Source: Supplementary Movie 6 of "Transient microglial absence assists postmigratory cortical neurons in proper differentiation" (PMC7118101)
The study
The authors image microglia in the developing mouse cerebral wall, in cultured slices and in utero, to ask how their position is controlled around embryonic day 14-16 and whether it matters for neurons in the cortical plate. One candidate they test is the chemokine CXCL12 and its receptor CXCR4.

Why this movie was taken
It compares microglia positioned in the cortical plate of cultured coronal slices from E14 wild-type mice (left panel, "WT") and mice lacking the receptor (right panel, "Cxcr4-/-"). Both carry one CX3CR1-GFP allele, so microglia are green; this reporter also labels perivascular macrophages. The grey background appears to be transmitted light. Arrowheads mark microglial cell bodies (yellow in WT, cyan in Cxcr4-/-). One image every 5 min for 8 h; the clock in each panel reads hours:minutes. Scale bar 50 µm. The orientation of the tissue is not labelled in the frames.

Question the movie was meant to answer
Does loss of CXCR4 affect how microglia in the cortical plate move, and if so, in what way?

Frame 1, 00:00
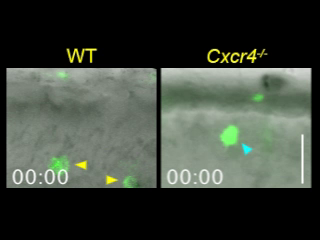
Microglia, the brain's resident macrophages, are moving here through the embryonic cortical plate, a dense layer of young neurons beneath the meninges. They enter the brain from outside and crawl by extending processes and pulling the cell body after them through gaps between neurons. From other work, CXCL12 is made both by the meninges and in the deeper subventricular zone (PMC8732885), and its Gi-coupled receptor CXCR4 can steer migrating cells. Comparing the genotypes asks whether microglia need that receptor for motility, for direction, or for neither. Since "mice lacking the receptor" suggests a whole-body loss, altered neurons or meninges could also contribute.

The layered band along one edge is probably the meninges and brain surface, so the cortical plate would lie beneath it. In wild type, two marked CX3CR1-GFP microglia sit roughly 80 and 95 µm from that border. The marked mutant cell lies only about 20 µm from it, rounded, compact and without obvious long processes, so the cells do not start from matched depths and the mutant has far less room to climb. Small GFP-positive cells at the surface in both slices are probably meningeal or perivascular macrophages. The mutant microglion has therefore reached the cortical plate region, but one frame cannot show whether any cell is moving.

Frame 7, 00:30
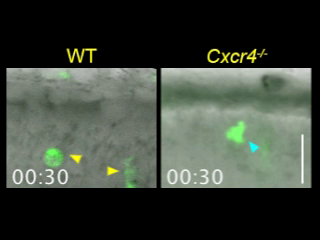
The mutant microglion is actively remodelling its edge, so protrusion doesn't require CXCR4. Its compact shape at the start was only momentary. It pushes a blunt lobe toward the brain surface within 5-10 min, gathers into an elongated body by 15-20 min, then extends a new process obliquely. Its body shifts only several micrometres, mostly parallel to the surface. Actin-driven protrusion and contraction probably power these shape changes, but they have yet to carry the cell far.

The two wild-type microglia each shift about 10 µm toward the presumed meninges. One does so mainly in the first 10 min, then rounds up and nearly stalls. The fainter one stretches along the surface-to-depth axis, as though squeezing between radially arranged neurons. Half an hour is too short to call either genotype's movement directed.

The GFP-positive cell at the mutant surface brightens, then vanishes by about 15-20 min, probably a motile macrophage leaving the focal plane.

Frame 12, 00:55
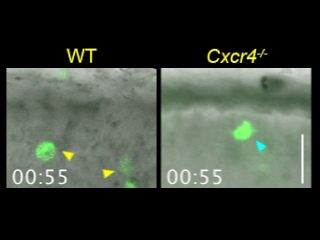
The rounded wild-type microglion breaks its stall and moves again, so the pause was part of stop-and-go crawling. It stays put until about 00:40. Its GFP then concentrates at the surface-facing side at 00:45, and the body travels roughly 10 µm by 00:55, obliquely toward the presumed meninges. It remains nearly round with no long leading process, which suggests amoeboid movement, probably driven by cortical actomyosin and short protrusions too fine or dim to resolve. The second wild-type cell advances only a few micrometres, and its dim GFP separates from a brighter spot deeper down, either its own rear or another cell.

The mutant microglion extends its oblique process, which lobes at 00:40-00:45, then folds it back into a compact body displaced about 7 µm, mostly parallel to the surface. Protrusion can therefore be followed by body displacement without CXCR4. Its path so far is less surface-directed than the wild-type cell's, but with so few cells and unmatched starting depths, that isn't yet a genotype effect.

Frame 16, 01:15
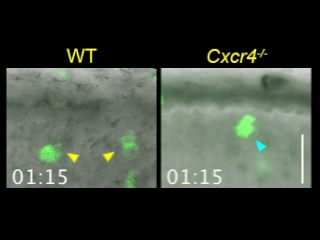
The fainter wild-type microglion makes the interval's clearest advance, a process-led step toward the presumed meninges. It hardly moves until 01:05, when a thin, faint process reaches ahead. By 01:10 it is strung out along the surface-to-depth axis, and by 01:15 its body has gathered about 22 µm nearer the surface. Actomyosin contraction probably pulls the body through the narrow gap. The brighter GFP spot stays behind, so it is more likely a separate cell than this one's rear.

Its rounded neighbour shuttles back and forth by 5-8 µm between frames, with a net shift of only about 5 µm, slightly deeper. Its earlier surfaceward run was therefore not sustained. A dim interior at 01:00-01:10 could be a vacuole or an unevenly filled cell.

The mutant microglion buds a surface-facing lobe at 01:00, mostly withdraws it, then extends a broader one by 01:15. Its GFP shifts about 4-5 µm surfaceward, but the surrounding tissue and the border themselves shift about 3 µm the same way, and much of the rest is the lobe filling. The lobe shows that protrusion can point surfaceward without CXCR4; it doesn't yet show that the body can move that way.

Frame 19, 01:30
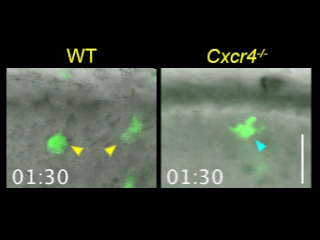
Both wild-type microglia advance toward the presumed meninges, while the mutant protrudes in several directions without getting anywhere. The rounded wild-type cell covers about 13 µm in two steps, by 01:20 and again by 01:30, with a pause between. A short process points obliquely toward the surface at 01:15-01:20 and the body follows roughly that line, so its movement is not entirely without a leading process, as I suggested earlier.

The fainter wild-type cell extends a dim side branch at 01:25, which is gone by 01:30, when the body has elongated along another path about 15 µm closer to the surface. It is probably testing gaps between neurons and committing to one.

The mutant microglion withdraws its broad surface-facing lobe, stretches parallel to the surface by 01:25, then carries three processes by 01:30; its body ends only a few micrometres deeper. Without CXCR4 it may be failing to stabilise one dominant front, but its position near the border could also be holding it there.

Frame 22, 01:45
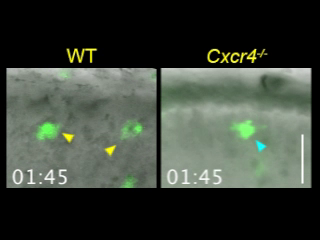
The rounded wild-type microglion makes its longest sustained run so far, moving in every 5-min step and ending about 13 µm nearer the presumed meninges. It first goes almost straight surfaceward, stretching along the surface-to-depth axis by 01:40 as if squeezing through a gap between neurons. By 01:45 it has swung about 10 µm sideways, with a lobe jutting to that side, so it is persistent but not on a straight path.

The fainter wild-type cell stalls after its recent advances. By 01:45 its GFP outlines a dim interior several micrometres wide; it may be wrapping a neuronal cell body or holding a vacuole, but weak signal leaves this open.

The mutant microglion withdraws its surface-facing process by 01:35 yet keeps two opposed processes roughly parallel to the surface, its body barely moving; only a short surface-facing stub is present at 01:45. Its protrusions are therefore not all unstable, as I had suggested. Opposed processes may be anchoring it, though proximity to the border remains an alternative to CXCR4 loss.

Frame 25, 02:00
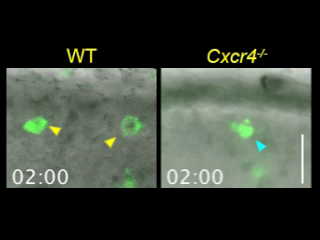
The rounded wild-type microglion turns from surfaceward travel to moving mainly parallel to the presumed meninges, so its direction is not fixed. It barely moves until 01:50, then puts out a small round bud at 01:55. Its body follows into that side by 02:00, having moved about 12 µm sideways and 6 µm surfaceward. A bud that fills with cytoplasm suggests bleb-like or lobopodial advance, probably driven by cortical contraction.

The fainter wild-type cell stays almost in place while its GFP resolves into a nearly closed ring around a dim core roughly 8 µm wide. The core's persistence argues against flicker; wrapping or engulfing a cell body is plausible, but a large vacuole is too.

The mutant microglion extends a knob-tipped process surfaceward at 01:50, then pulls it back to a small knob by 02:00, its body still in place. One of its opposed processes has almost faded too, so paired anchoring explains its immobility less well. Protrusion remains active without CXCR4, but isn't yielding net travel here.

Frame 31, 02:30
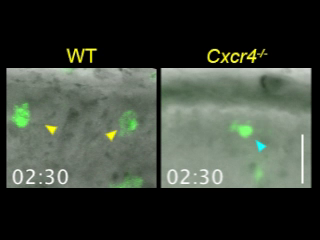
The wild-type microglia keep reorienting, while the mutant repeatedly commits a lobe toward the surface without bringing its body along. The brighter wild-type cell pauses until 02:10, briefly trailing a deeper tail, then moves sideways and surfaceward. A tapered process points obliquely surfaceward at 02:20 and the body shifts about 10 µm to that side by 02:25, but it has reversed about 17 µm by 02:30, now with two short surfaceward prongs. Net travel is about 15 µm sideways and 10 µm surfaceward, so one process doesn't lock in a route.

The fainter cell stays nearly in place as its ring becomes a one-sided crescent by 02:20-02:25, then partly re-forms. The GFP is redistributing around the still-dim core, which fits flexible wrapping as well as a vacuole.

The mutant's surface-facing knob swells at 02:05 to almost reach the border, disappears by 02:10, and a smaller one recurs at 02:25 only. Rapid filling and retraction without CXCR4 suggests weak adhesion or a physical barrier there; a second cell crossing focus is also possible.

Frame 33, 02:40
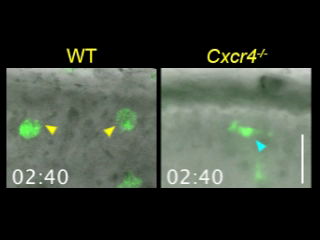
The brighter wild-type microglion now abandons its surfaceward heading and goes deeper, so moving away from the presumed meninges is within its normal repertoire. Its two surfaceward prongs are gone by 02:35, when a dim lobe points sideways and slightly deeper. By 02:40 that lobe has filled into a compact, notched body, about 13 µm deeper and 9 µm sideways overall. The cell has probably swapped fronts, with contraction withdrawing one side while cytoplasm fills the other. This looks more like exploration than steady climbing of a meningeal gradient.

The fainter wild-type cell drifts only about 4 µm surfaceward as its GFP re-forms a fuller ring around the dim core; wrapping and a vacuole remain possible.

The mutant microglion makes another short-lived surface-facing knob, seen only at 02:35, and its body stays put. It also regrows a thin process opposite its broader lobe, both roughly parallel to the surface. I discounted paired anchoring too quickly: opposing traction could help explain its immobility, although this doesn't show that CXCR4 loss causes it.

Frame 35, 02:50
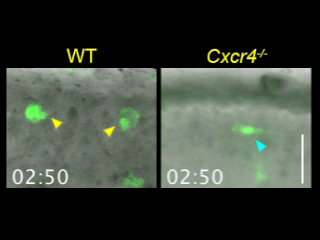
The brighter wild-type microglion resumes travel toward the presumed meninges, moving about 16 µm surfaceward and 5 µm sideways in two successive steps. I overstated its turn when I said it had abandoned that heading; the deeper move was a brief excursion. At 02:45 it spreads into an angular body with opposed points, then by 02:50 rounds up around a new position, with a side bud that isn't aligned with its travel. Contraction probably gathers the body after competing protrusions have tested different routes, and the bud could be a new front or the remains of a losing one.

The fainter wild-type cell barely moves. Its ring is clearest at 02:45, then its GFP masses on the deeper side, so the core still fits either wrapping or a vacuole.

The mutant microglion draws in its angled lobe and becomes a slim spindle parallel to the surface by 02:50, its body in place. Two opposed ends without displacement again fit balanced traction, but confinement near the border remains possible.

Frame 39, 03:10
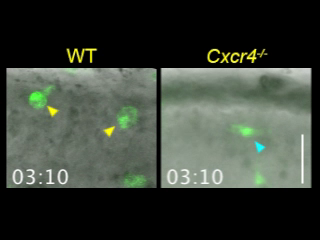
The brighter wild-type microglion keeps advancing toward the presumed meninges, gaining about 13 µm while its body drifts only about 4 µm sideways. It leads with a broad surface-facing front and tapers behind at 02:55, then tests several short protrusions at 03:00 as GFP concentrates in its surface-facing half. These mostly disappear by 03:05; at 03:10 a single oblique process about 13 µm long leaves a rounded body. The cell has probably resolved competing fronts into one, with rear contraction bringing the body forward, though whether it follows this process isn't yet known.

The fainter wild-type cell holds position as its ring fills out again, without settling wrapping versus vacuole.

The mutant microglion extends one end into a thin process, whose tip swells at 03:00 and has faded by 03:05, while the opposite, lobed end persists. Its body still doesn't follow, so balanced traction alone explains its immobility less well; weak force transmission or confinement could contribute. A deeper mutant cell draws in its faint surface-facing process and becomes compact.

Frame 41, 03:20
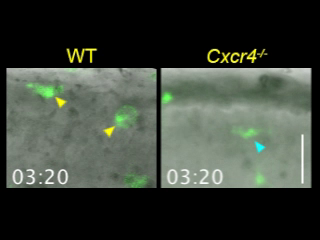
The brighter wild-type microglion now follows its oblique process: by 03:15 its body has filled that route, moving about 13 µm sideways and 8 µm surfaceward and leaving a short knobbed tail where it had been. A process picked from competing fronts can therefore set the next step, probably as adhesion at the front lets rear contraction pull the cell through. The commitment is brief. By 03:20 the cell has stretched roughly parallel to the presumed meninges, with a longer process reaching back the other way and nearer the surface, while the body slips a few micrometres backward. Having come close to the border, it may be turning along it.

The fainter wild-type cell holds position as its GFP gathers on one side of the dim core.

The mutant microglion stays put in this plane, its GFP now only about a quarter of its starting signal and its outline irregular, perhaps by flattening or by moving deeper into the slice, which a single plane cannot follow. A bright cell is back in the surface band at the side of the field by 03:20, where one also showed briefly at 02:55 and 03:05. It is probably a macrophage sliding in from the side, so cells there seem able to move without CXCR4.

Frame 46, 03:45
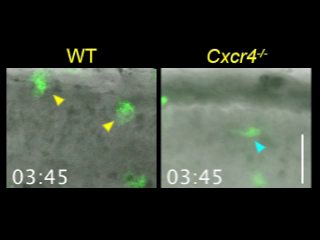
The brighter wild-type microglion gives up its stretch along the border and reaches into the presumed meningeal band, which weakens my suggestion that it was turning along the surface. By 03:25 its body has rounded up about 8 µm to the side of its longer process, and a broad surfaceward extension joins it; a side arm there has mostly gone by 03:30. Its deep end then holds for about 15 min while GFP shifts surfaceward by 03:40-03:45. Cytoplasm is probably flowing into an anchored front before the rear releases, though an overlapping meningeal macrophage could contribute signal.

The fainter wild-type cell loses its ring: GFP gathers deeper by 03:35, then switches surfaceward, and no distinct core remains at 03:45. It may have released its contents, collapsed a vacuole or shifted in depth.

The mutant microglion polarises into a tapered shape with one long process, yet its body moves only a few micrometres, so polarity without CXCR4 isn't yielding travel here. The surface-band cell keeps slipping in and out at the field's edge, as expected of a motile macrophage.

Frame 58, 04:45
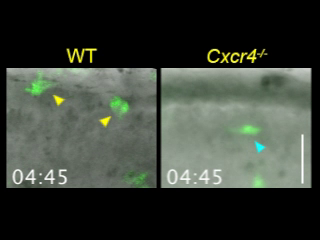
The brighter wild-type microglion has stopped climbing and now explores the brain's border: having reached into the presumed meningeal band, it doesn't follow through. It draws its deep end in by about 4 µm by 04:05, but GFP then gathers at the cortical side and spreads roughly parallel to the surface by 04:25. A surfaceward lobe is clear at 04:35, a slender arm reaches sideways and deeper at 04:40 only, and several short points surround the body at 04:45. I dismissed turning along the border too early; the pial basement membrane may resist entry, or surface cues may hold the cell there.

The fainter wild-type cell stays broad and rounded until 04:05, then withdraws its dim deeper part as GFP concentrates into two surface-facing lobes. Its body gains only about 5 µm surfaceward and 6 µm sideways, mostly after 04:05, consistent with slow rear contraction; tissue drift supplies about 2-3 µm of that rise.

The mutant microglion extends both ends by 04:15, then shortens and thickens by 04:35, yet its body shifts only about 3 µm. Without CXCR4 it remains contractile and repeatedly remodels, again without net travel, though confinement remains possible.

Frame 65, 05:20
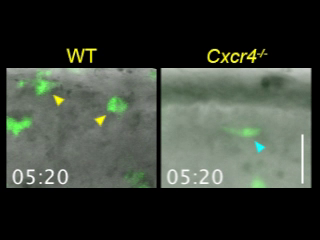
Wild-type microglia differ widely in how far they travel here: one patrols the border in place while another crawls rapidly through the cortex. The brighter marked cell throws an arm about 15 µm sideways by 04:50 and withdraws it by 04:55. It spreads along the border again at 05:15, then compacts, for a net shift of only about 7 µm. Its surfaceward extension persists throughout, perhaps as an anchor, though an overlapping meningeal macrophage could contribute.

An unmarked cell comes into view from the side by 05:10, roughly 30-40 µm beneath the border, and by 05:20 its two-lobed front reaches about 25 µm into the field, mostly in the last 5 min. It is probably a microglion moving parallel to the surface, so rapid motility isn't reserved for surfaceward travel. The fainter marked cell merely compacts into a fuller, rounder body.

The mutant microglion keeps a tapered process, roughly parallel to the border, from 04:55 to 05:20, but its body shifts only 3-4 µm. Neither protrusion instability nor the border alone readily explains this; weak traction or crowded neurons might.

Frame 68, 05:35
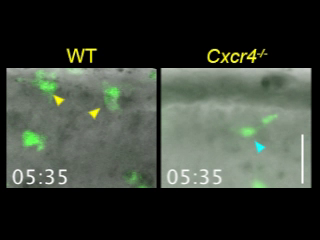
Wild-type microglia show that fast crawling and a fixed heading are separate things. The unmarked cell fully enters the field by 05:25, then reverses sideways and turns deeper, ending about 15 µm farther from the presumed meninges by 05:35; its path is therefore not simply parallel to the surface, as I had suggested. A thin, knobbed surfaceward process at 05:30 loses out to the tapered deep end, and the body gathers there.

The fainter marked cell leaves its rounded pause after 05:25, stretching along the surface-to-depth axis as GFP concentrates surfaceward. Its front advances roughly 10 µm while its dim rear lags, probably before contraction. The brighter cell spreads along the border, then compacts with a short deeper process, still patrolling in place.

The mutant body stays put as its tapered process largely fades. An elongated GFP-positive segment appears obliquely surfaceward at 05:35, faintly linked to it. This could be a rapidly filled process on the opposite side or a second cell entering focus, so its direction can't yet be credited to this cell.

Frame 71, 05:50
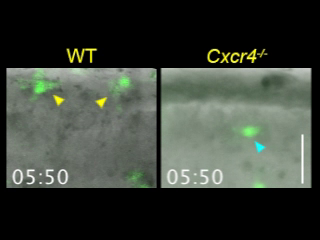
The fainter wild-type microglion now turns its stretched shape into travel, supporting the front-first, rear-later sequence I suggested. Its GFP-rich front advances about 5 µm in each 5-min step, ending roughly 10 µm nearer the presumed meninges and 12 µm to the side. Its rear narrows to a tail by 05:40, then leaves only dim traces behind, probably as rear contraction drives cytoplasm forward.

The brighter cell patrols in place, putting out a side arm at 05:40, withdrawing it by 05:45 and regrowing it by 05:50 beside a new short deeper process. The unmarked cell draws in its deep process and shifts sideways by about 6 µm by 05:40, then is gone by 05:45; it may have left sideways or changed focal depth.

In the mutant, the surfaceward segment shrinks to a speck by 05:40 as the body looks fuller. This favours a retracted process, though a second cell leaving focus remains possible. The body rounds up almost in place, so any surfaceward reach without CXCR4 again yields no travel.

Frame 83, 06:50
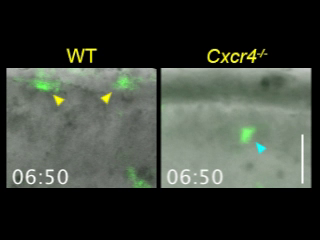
Both marked wild-type microglia now remain at the brain's border, having ended their surfaceward travel without losing motility. The fainter one shows little net movement and, by 06:50, fine projections spread mostly along the presumed meninges. The brighter one has a deeper process at 06:00 and a roughly 28 µm side arm at 06:10; that arm is gone by 06:20, and a different, deeper-bending arm appears by 06:40. Surface cues or basement membrane probably hold the bodies while actin-driven processes explore. A deeper wild-type cell lengthens obliquely from about 06:10.

The mutant microglion sends a thin process obliquely surfaceward at 06:10, then has a bright knob about 16 µm from its body at 06:30, gone by 06:40 as the body thickens along that axis. This supports a refilling process over the second cell I considered earlier. Yet the body ends about 4 µm deeper, still short of the border. Because wild-type cells also settle here, low displacement alone isn't a mutant trait; the mutant differs in stalling before the border, with only one marked cell.

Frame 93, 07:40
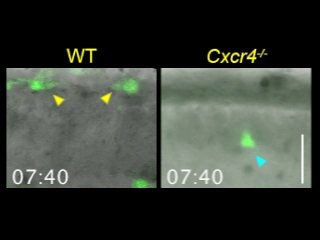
The wild-type microglia keep both searching and moving along the brain's border, so arrival there isn't a fixed arrest. The fainter one, which I described as showing little net movement, glides about 6 µm parallel to the presumed meninges, mostly between 07:05 and 07:25, then holds as a rounded body with a dim tapered tail. The brighter one's body shifts only about 5 µm. GFP bulges into its side arm at 07:15 and gathers back by 07:25, and by 07:40 a thin process reaches about 28 µm along the surface, ending in a bright spot that could be its swollen tip or another cell. The deeper wild-type cell withdraws its oblique process and rounds up by 07:05.

The mutant microglion fills another knob about 20 µm surfaceward at 07:05, gone by 07:15 when only a short hook points that way. Repetition along this route supports one refilling process. Its body meanwhile slides about 7 µm the other way, deeper into the cortex, ending as a compact wedge by 07:40. Tissue drift accounts for only 1-2 µm of this, so the cell can still shift its body without CXCR4, but not after its surfaceward reach.

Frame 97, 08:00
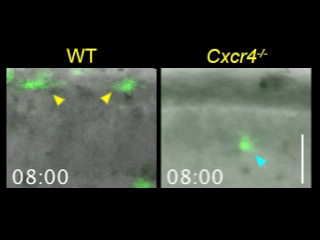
The brighter wild-type microglion swaps exploratory fronts at the brain's border without leaving it. Its long side process thickens and shortens by 07:45 and is gone by 07:55; by 08:00 the body has spread to about 30 µm along the presumed meninges, with a fine projection on the opposite side. The spot I suggested might be its swollen tip is more likely another cell, because GFP persists there, nearer the surface, after the process withdraws. The fainter cell stays put but swaps its smooth outline for short projections.

The mutant microglion rounds up, leaving a dim surfaceward stub. Its body sits about 3 µm deeper, of which tissue drift could explain 1-2 µm.

Over 8 h both marked wild-type cells left the cortical plate for the thin zone just under the meninges, where wild-type microglia are known to gather (PMC8732885). The mutant kept remodelling within the cortex and, measured from the border, ended about 14 µm deeper than it began. CXCR4 therefore isn't needed for protrusion but may turn it into directed exit, probably toward meningeal CXCL12. One marked mutant cell and whole-body loss cannot separate lost guidance from weak traction or altered surroundings.

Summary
Microglia crawl through the cortical plate by stop-and-go movement, extending processes or broad lobes and then drawing the body after them, probably by actomyosin contraction. Both marked wild-type cells travelled toward the presumed meninges. The brighter one gained about 65 µm by 03:10 despite sideways turns and a brief retreat around 02:40; the tissue around it rose only about 12 µm meanwhile, so most of this was its own crawling. It reached the border region by 03:45, and its body then stayed there, exploring, until 08:00. The fainter one rose about 50 µm by 01:45, slowed while its GFP formed a ring, moved again between 05:25 and 05:50, and was at the border by 05:55. Not every wild-type cell behaved this way: a deeper unmarked cell stayed deep, and another entered from the side around 05:10, turned deeper and disappeared by 05:45. The marked mutant microglion remodelled throughout, forming opposed processes and recurrent surfaceward knobs, yet ended only about 15 µm sideways. Its distance below the border grew from about 22 to 36 µm, partly because the border rose and partly because its body slid about 10 µm deeper after 06:00.

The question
The movie answers partly. Without CXCR4, the marked microglion kept protruding and contracting (01:45, 05:20, 06:30, 07:05) but made little net progress and never reached the border, though it began only about 20 µm away. Both marked wild-type cells moved about 80-95 µm surfaceward (compare 00:00, 03:10 and 08:00). This fits a role for CXCR4 in moving microglia out of the cortical plate, probably guided by meningeal CXCL12, rather than in protrusion itself. In the same study's movie of deeper cells, the marked mutant also stays within about 15 µm of its start while the wild-type cell travels about 70 µm toward the ventricle, so the stall isn't peculiar to the meningeal side. Neither movie shows whether direction, traction or speed fails. Only one mutant cell was marked here, starting depths differed, some wild-type cells did not go surfaceward, and whole-body loss could alter the surrounding tissue. The mutant's GFP also fell by about three quarters by 03:30 and partly recovered, so it may have moved through the slice's thickness, which this view would miss.

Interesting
First, the fainter wild-type cell's GFP surrounded a dim core about 8 µm wide from about 01:45 to 03:20, while it advanced little. It could be engulfing a cell body, which would suggest that phagocytosis slows migration, or holding a vacuole. Rounded, stationary microglia show similar dim cores in the study's slices stripped of meninges, so the ring may simply accompany slow, rounded cells. Confidence is low; imaging labelled neurons, a cell-death marker and a lysosomal dye in 3D would test this.

Second, both wild-type bodies remained near the border while their processes kept searching. In the study's other wild-type movie, with the meninges outlined, marked cells likewise stop just beneath them, in what other work calls the marginal zone (PMC8732885). Basement membrane or surface cues may retain them; confidence is moderate for retention, low for mechanism. Labelling laminin and applying a CXCR4 blocker after arrival would separate a barrier from continuing chemokine signalling.

Third, the mutant repeatedly filled a surfaceward knob along a similar route (06:30, 07:05) while its body slid the opposite way. Protrusion may be uncoupled from traction; confidence is low with one cell. Tracking many cells with F-actin and myosin reporters, and deleting Cxcr4 only in microglia, would test whether the defect belongs to the cell.

